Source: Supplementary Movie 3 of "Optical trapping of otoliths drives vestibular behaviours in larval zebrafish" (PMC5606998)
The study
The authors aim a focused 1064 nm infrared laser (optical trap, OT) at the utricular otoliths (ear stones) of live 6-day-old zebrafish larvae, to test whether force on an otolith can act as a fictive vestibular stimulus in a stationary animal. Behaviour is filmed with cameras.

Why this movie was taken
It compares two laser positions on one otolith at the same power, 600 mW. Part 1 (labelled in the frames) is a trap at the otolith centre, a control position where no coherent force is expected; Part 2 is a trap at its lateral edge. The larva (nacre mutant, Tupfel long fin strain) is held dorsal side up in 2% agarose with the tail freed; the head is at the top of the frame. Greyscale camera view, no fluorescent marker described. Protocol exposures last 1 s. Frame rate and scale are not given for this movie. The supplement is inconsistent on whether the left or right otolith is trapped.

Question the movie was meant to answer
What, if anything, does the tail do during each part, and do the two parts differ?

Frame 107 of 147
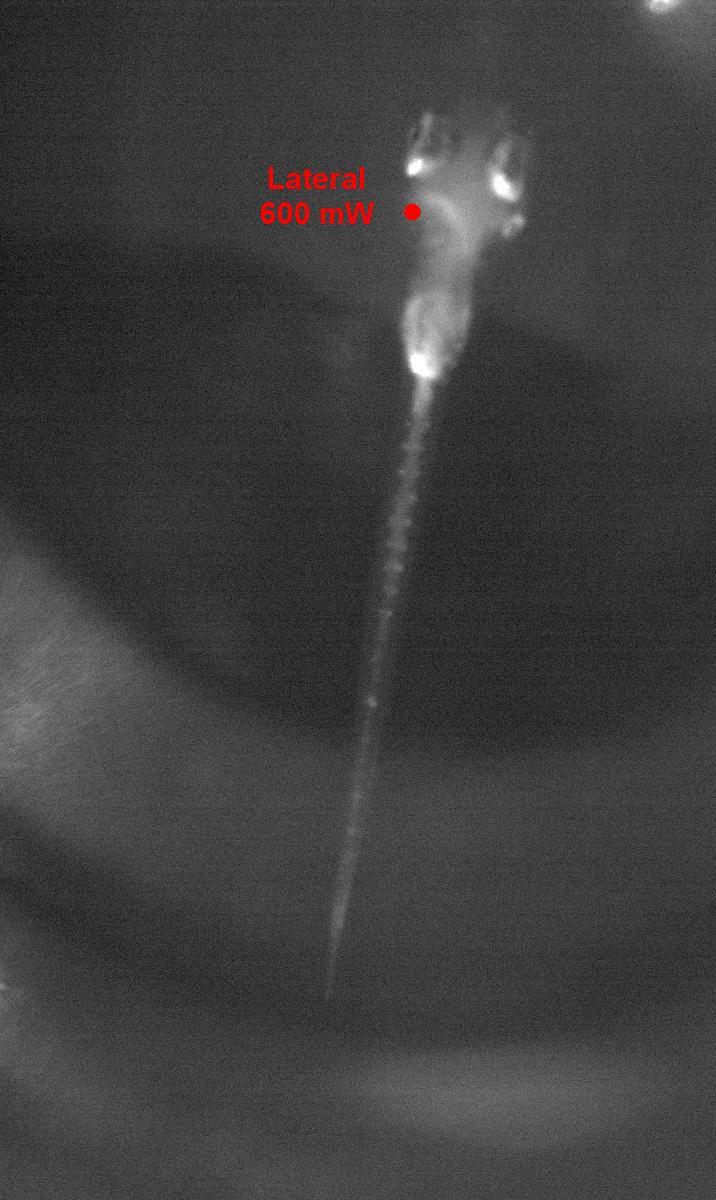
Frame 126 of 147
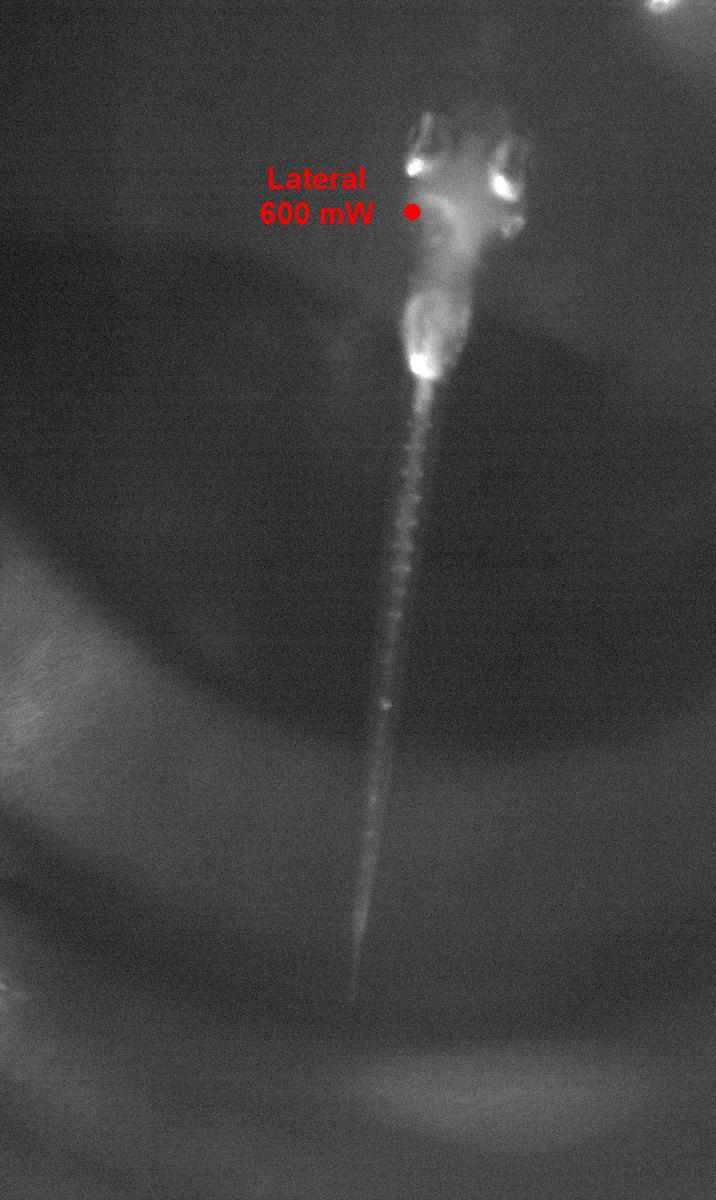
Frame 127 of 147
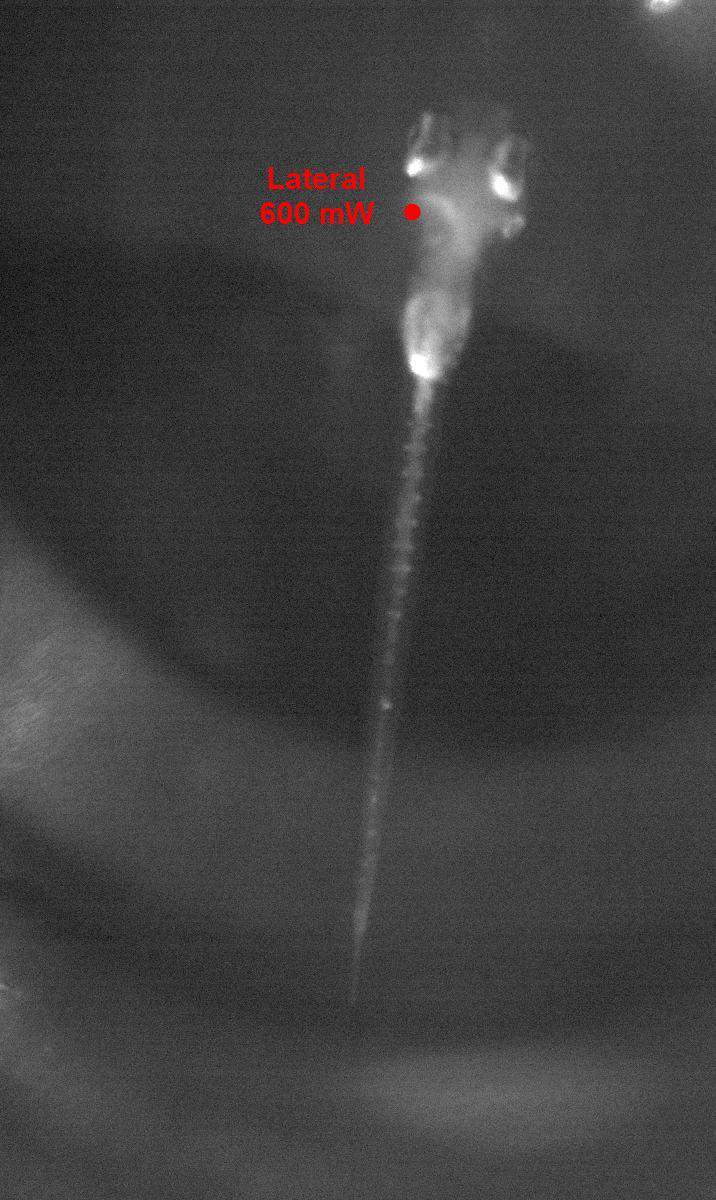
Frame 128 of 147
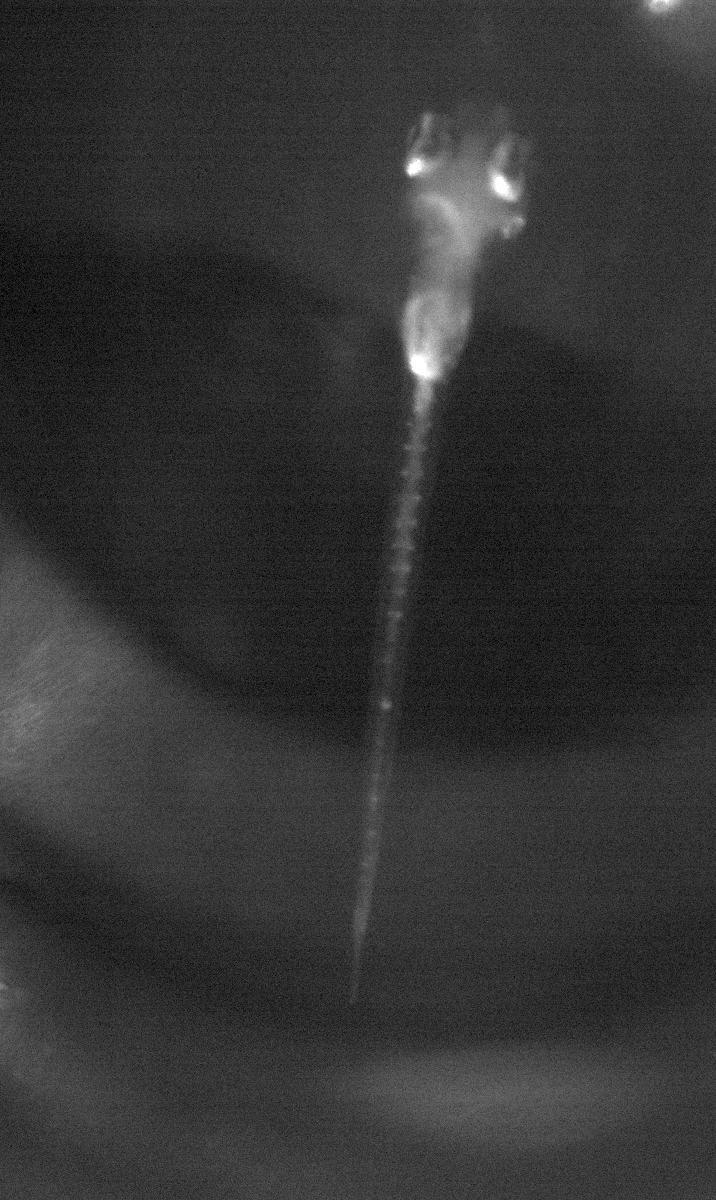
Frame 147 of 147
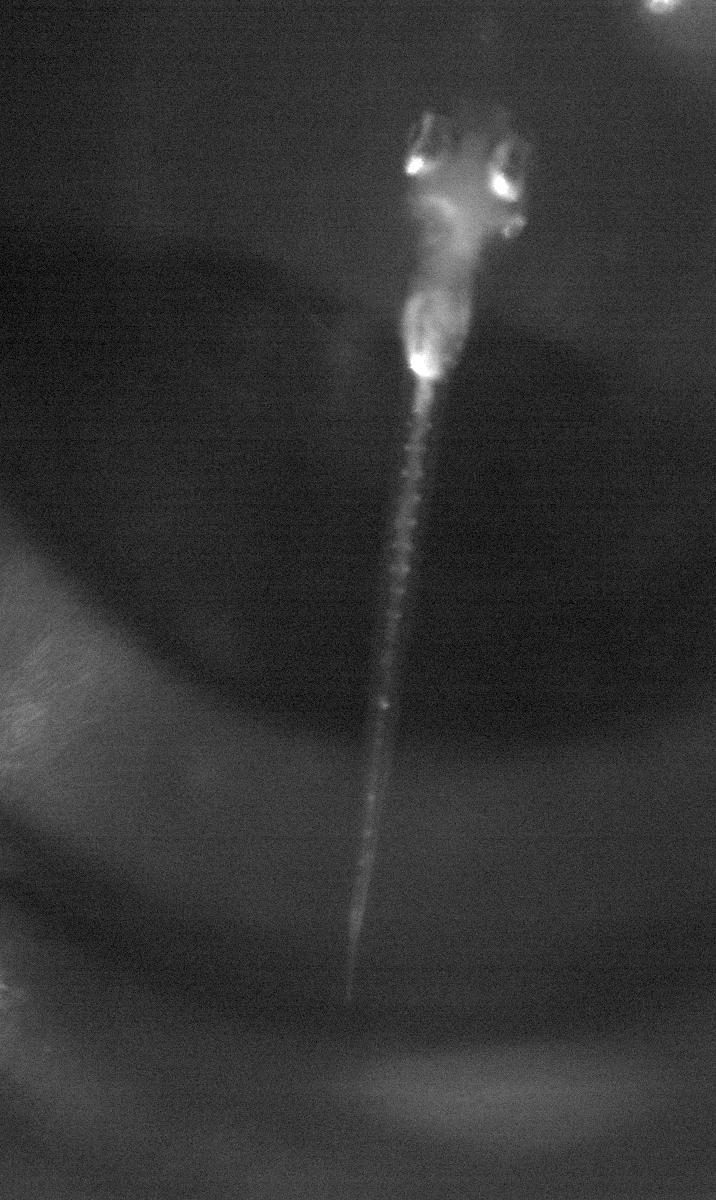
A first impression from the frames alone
The bend outlasts the force and relaxes much more slowly than it formed. Frames: the tail holds for about two frames after the marker goes, then returns only to about two thirds of its held deflection by frame 146, roughly 1 s at the inferred 50 ms per frame. At onset the front half was nearly settled in about 0.5 s. There is no overshoot to the opposite side. Inference: a passive elastic tail alone would probably return sooner, so fading hindbrain or spinal drive, slow muscle relaxation, a stone creeping back or cooling tissue may set the pace. A memory-like posture signal is one possibility.

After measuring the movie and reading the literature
Fish tail straightens slowly after ear-stone push ends
In all 6 edge-push trials measured, from two larvae, the tail bent quickly when a laser pushed the ear stone and straightened several times more slowly afterwards; the authors already state and plot this, and the cause is untested.

Needed but not possible on these movies: nerve recording, otolith tracking, and a limp-tail control. So the slow return is seen; its cause is untested.

The first reader described the tail correctly. With the trap at the otolith's edge, the tail bends within a frame or two, reaches 80% of its bend in 0.3-0.5 s, and at the tip is still creeping outward when the laser stops; scattered light confirms the marker timing. The bend holds one or two frames, then falls to about two thirds by frame 146, without overshoot. A twitch at frames 134-135 interrupts the return, and the last frame deflects again. The one centre-trap trial gives no step.

In 6 of 6 lateral-trap trials (Movies 2, 3 and 4; two fish, because Movie 4 looks like the Movie 3 larva mirrored) half-return is slower than half-rise: 0.06-0.25 s up, and 0.5-1.5 s down in the five that got that far. Not every record is so tidy. At 200 and 100 mW the bend already sags during the push; in the published 600 mW curves, Fish 2 and 5 peak before offset, and one fish's lateral bend in Supplementary Fig. 5 does not decay in the window. The bend is therefore partly an onset response that fades, with the fading faster once force stops.

The authors call the return passive without a test. One of one double-trap trials argues against simple passivity: after laser-off the tail snaps straight in two frames, slightly past baseline, then bends back to more than a third of its former deflection and fades. The published averages show such a re-bend plainly in one fish, slightly in three, and not in one; none crosses baseline. It may also be the end of a brief flick. I put lingering tension or drive at about 60%, without saying whether ear, brain or muscle holds it. The eyes do not settle it: in Movie 5 Part 2 the right eye returns slowly, but the left falls by half in about five frames on a drifting baseline.

The observation is in the source paper: text, legends, Fig. 3c,f and Supplementary Figs 4-5. Later work traces a related reflex through tangential nucleus, nMLF and hypaxial muscle (PMC10006170). Little is left as new beyond numbers from six trials and the caution that 'passive' is untested.

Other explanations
Shares below are exclusive main causes and are judgements. Passive elastic/viscous return (35%; the authors' 'passively'): for, monotonic decay, no overshoot in 6 of 6 lateral trials; against, the 1 re-bend trial.
Slow muscle relaxation (25%): slow-type posterior hypaxial muscle serves the related reflex (PMC10006170); not measured here.
Fading brain drive or leaky memory (20%): would fit slow eyes and tail, but the eye evidence is mixed. For: Movie 5 Part 2 right eye at 0.59-0.67 of held roll 20 frames after offset; 600 mW published eye curves slow. Against: the left eye in the same trial falls to 0.47 in 5 frames and 0.14 in 10, though its baseline was drifting that way; Supp. Fig. 6 Fish 3 at 400 mW returns fast and Fish 1 at 400 mW falls during the laser.
Stone creeping back or slow afferent recovery (15%): stone not tracked; against, medial-trap release gave a fast opposite bend in 1 of 1 trials.
Cooling or other (5%): no bend with the centre trap at equal power (1 trial) and slow return also at 100 mW; warmth altering the decay is not excluded.
Twitches: prolong the Movie 3 bend only. Marker error: excluded in Movie 3; markers end 1-3 frames early in several parts of Movies 2 and 4, too little to explain the decay.

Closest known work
Nearest: PMC5606998 (source, opened): same observation, stated and plotted; no decay constant or tested mechanism in what I read. PMC10006170 (opened, passages): vestibular body bend via tangential nucleus, nMLF and hypaxial muscle; bend slowly decreases as the fish rights itself, but there the stimulus fades too; decay after light-off is not discussed in passages read. PMC9908314 (opened, passages): vestibulospinal calcium responses to tilt with fast and slow decay; no tail behaviour, slow indicator. PMC10241381 (abstract only): sustained spiking in vestibulospinal neurons on depolarisation. Thiele et al. 2014 known only through the source's citation. Left as new: nothing in the observation; only decay numbers from 6 trials and a remark that 1 double-trap trial re-bends, a feature already visible in Fig. 3f.

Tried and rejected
Exponential fits in Movie 3: degenerate. Monotonic power dependence of decay: tip half-times 0.81, 1.44, 1.50, 0.63 s at 600, 400, 200, 100 mW, none. 'Laser-off does not matter at low power': rejected, slope about doubles at offset. Linear sum in the single Movie 4 trials: does not fit the tip; LOmed tracking noisy. Eyes and tail sharing one slow cause: withdrawn as support for the main reading, since the left eye in Movie 5 Part 2 returns fast. Movie 5 Part 1 (jump near frame 43) and Part 3 (drifting baseline) not used. Frame interval: 16-21 frames per nominal 1 s, so seconds are approximate.

